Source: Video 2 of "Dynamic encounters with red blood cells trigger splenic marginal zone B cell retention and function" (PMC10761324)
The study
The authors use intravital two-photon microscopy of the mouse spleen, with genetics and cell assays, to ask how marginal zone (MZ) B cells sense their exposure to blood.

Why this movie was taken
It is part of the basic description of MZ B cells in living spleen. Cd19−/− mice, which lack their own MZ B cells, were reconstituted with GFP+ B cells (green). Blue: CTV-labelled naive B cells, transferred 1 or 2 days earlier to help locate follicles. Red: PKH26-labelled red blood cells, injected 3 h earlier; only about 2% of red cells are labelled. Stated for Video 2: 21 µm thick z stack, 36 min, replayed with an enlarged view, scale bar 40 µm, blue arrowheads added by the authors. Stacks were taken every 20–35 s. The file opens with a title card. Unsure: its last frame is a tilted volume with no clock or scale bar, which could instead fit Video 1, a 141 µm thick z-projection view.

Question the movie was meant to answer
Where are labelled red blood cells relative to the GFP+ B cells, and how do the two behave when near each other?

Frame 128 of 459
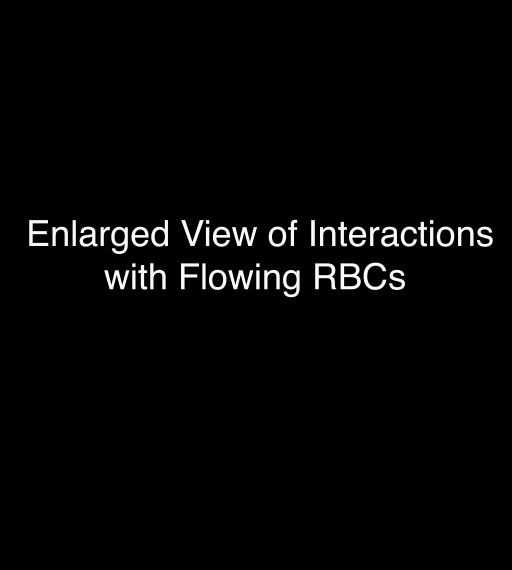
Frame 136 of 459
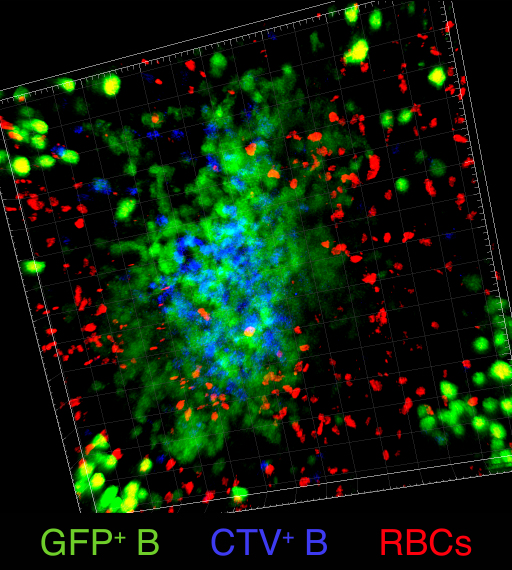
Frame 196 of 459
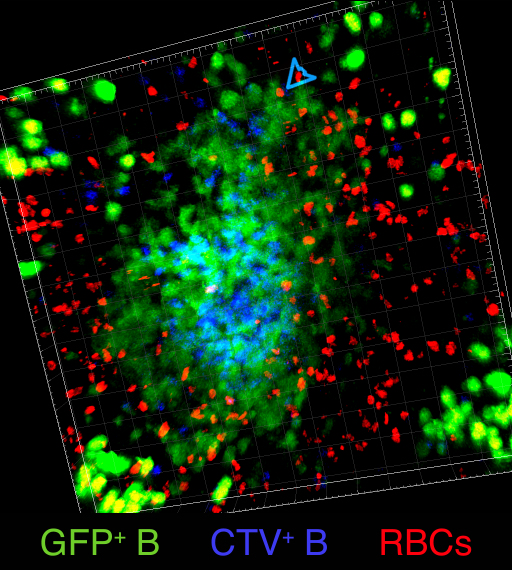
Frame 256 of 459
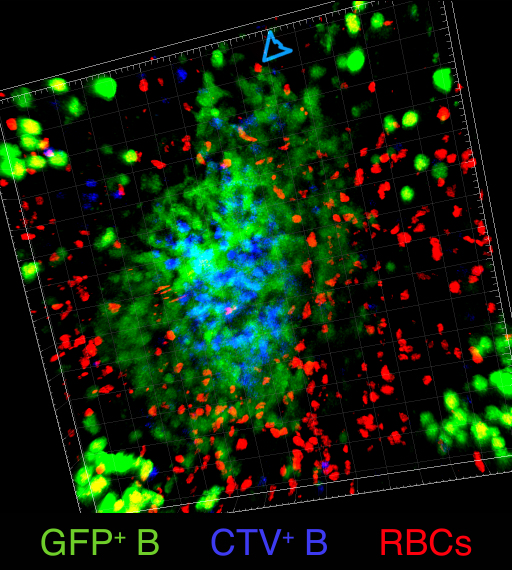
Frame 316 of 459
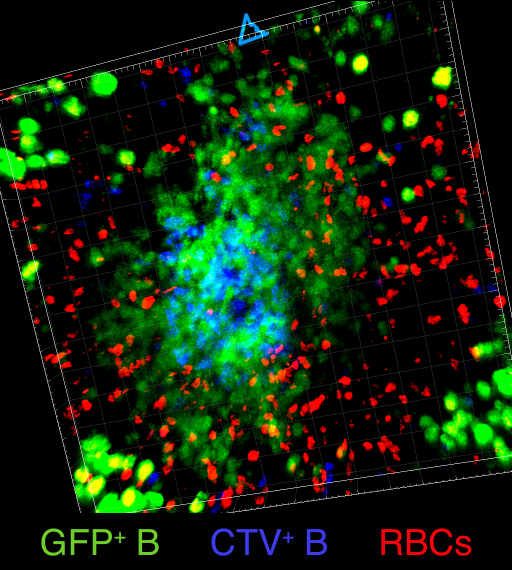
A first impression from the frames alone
Red cell travels with the crawling edge of the marginal zone for minutes, then comes off it. Frames: a labelled red cell stays at the GFP+ margin while most other red cells are replaced between stacks. It moves outward with the margin at roughly crawling speed until about 17:12, then departs faster while the margin draws back. Bright GFP+ cells nearby keep their places, so sample drift does not explain it. Inference: a B cell may hold or tow a red cell and later release it. A tethered red cell in flow could act as a sail that loads force onto the B cell. The flattened stack leaves contact unproven, and it is one event.

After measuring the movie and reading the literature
A slow red cell at the follicle rim
One labelled red blood cell (1 event, already plotted by the authors) lingers for about seven minutes in and beside a cluster of spleen B cells and then leaves; since 65 of 782 red-cell tracks far from these cells also persist, against 166 of 2,155 just outside them, lingering alone does not show that a B cell holds or tows it.

The claim that a B cell carries a red cell needs proof of contact in depth. A flattened 21 µm stack cannot give it, so that test is missing. The tests that could be run mostly came out against towing.

The red cell itself is real: one event. In the clocked view it can be followed from 10:08 to 17:31 with steps of at most 4.9 µm, a net path of 28 µm and a median speed near 5 µm/min. Drift is under 1 µm. Before 10:08 two red cells lie together and the arrow does not clearly separate them. The exit over the last three stacks is linked by eye.

Until about 13:12 the cell lies inside the projected GFP+ area, and the surrounding GFP texture barely moves while it crosses. From 13:31 to 17:12 it hugs the edge better than all 86 time-shifted controls, which speaks for holding. However, I chose that segment after viewing it; cell and edge advance together for only about four stacks and then stand nearly still, and the window 13:12-15:03 around the advance does not beat its control (p = 0.77). The edge retreats about a minute after the exit and returns; similar retreats follow 37 of 300 random edge points.

Slow red cells are common: 247 tracks last three minutes or more, against 1-5 by chance. Tracks of five stacks or more make up 166 of 2,155 just outside GFP+ tissue and 65 of 782 beyond 15 µm. The very longest tracks are somewhat more frequent at 5-15 µm, in small numbers. Videos 3 and 4 show no enrichment near GFP+ cells. Among 58 red cells lingering near the edge, 9 ride it at p<0.1, about 6 expected, and the edge does not retreat when tracks end. The edge-riding test finds 19 of 29 constructed followers, so a minority effect could be missed.

I favour slow percolation or brief lodging in a semi-confined space. The cause is inferred, since whatever slows the cell is unlabelled.

The paper already shows this event. Fig. 1e tracks the cell from 9:32 to 18:45 and says it interacted with several MZ B cells, which does not fit one towing cell. Force sensing is the paper's own model, tested with trapped beads on HEK293T cells. What remains is a caution limited to these movies: time spent beside a GFP+ B cell is not, by itself, evidence of binding.

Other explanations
1. A B cell holds the red cell for part of the path and releases it; about 10-15%. For: edge-hugging at 13:31-17:12 (0 of 86 shifted maps as good), and CD97-CD55 binding in the paper. Against: 1 event; post hoc segment; real joint advance only about 4 stacks; the window 13:12-15:03 does not beat the control (p = 0.77); no GFP co-motion over the whole track; only 9 of 58 edge-lingering tracks at p<0.1, median ratio to controls 1.0. That test detects 19 of 29 constructed edge followers, so sensitivity is moderate.

2. The red object is held or carried by an unlabelled phagocyte or other migrating cell; about 10%. For: crawling-like speed of about 5 µm/min. Against: the authors filtered bright far-red, dextran-loaded macrophages out of the red channel; this would not remove a dextran-negative carrier. Not testable here.

3. Several red cells make one apparent track; about 5% for 10:26-17:31, as no close alternative exists after stack 34. Plausible before 10:08, and for the exit, which is linked by eye.

4. Drift or rendering artefact: excluded (drift <=0.7 µm; held frames are authors' pauses).

5. Release triggers B-cell retraction: not supported. Edge retreat after the end of 58 edge-lingering tracks has median 0.04 µm against 0.06 µm at 232 random points, p = 0.59; simulated power 0.85 for a 1 µm mean retreat but 0.39 for 0.5 µm. Track ends include linking failures, which weakens this test.

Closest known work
Nearest: PMC10761324 (source; opened). Same event, read as one red cell contacting several MZ B cells; it does not claim towing, and its CD97 pulling and retraction evidence is from HEK293T cells with optically trapped beads. Left as new: nothing about the event itself; only my control measurements (lingering is about as frequent away from GFP+ cells; no general edge-riding or edge retreat in 58 tracks).
PMC5741619 (opened, passages): MZ B cells respond to shear by LFA-1 and VLA-4; no red-cell holding in the passages read.
PMC7237890 (opened, passages): labelled RBCs in mouse spleen, many very fast in vessels; T cells latch to stroma, not to RBCs.
PMC8228733 (opened, passages): review of RBCs adhering and forming tethers under splenic flow; adhesion is to endothelium or red pulp, not B cells.
PMC9963977, PMC8191316, PMC8230032 (not opened, abstracts only): RBC retention by human spleen in microfluidics; CD97-CD55 structure; leukocyte tethers.

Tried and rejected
1. Local GFP block matching for co-motion (four window sizes, injected-shift control): none over the whole track. Pooled over 803 steps of rim tracks there is a very weak positive cosine, 0.07 against a shuffled 97.5% limit of 0.05: it goes against a flat zero but is far too small to indicate carriage.
2. Lingering enriched near GFP+ cells: not found for tracks >=5 stacks in Video 2 nor >=3 min in Video 3 or 4. In Video 2, >=3 min tracks are 102/6,561, 113/3,617 and 39/1,661 (within 5 µm or inside, 5-15, beyond 15 µm), so slightly higher at 5-15 µm. Video 4 shuffled counts are high, so its long tracks are less trustworthy.
3. General edge-riding in 58 tracks: absent, moderate sensitivity.
4. Edge retreat after departure: absent.
5. Drift: excluded.
6. A CTV+ patch beside the red cell at stacks 36-43: noted, not measured.
7. Wild-type against CD97-deficient comparison (Videos 5, 6): viewed only; dense red pulp, no follicle rim, not a clean control.
8. Not run: zone-by-zone chance-linking control; any 3D contact test.

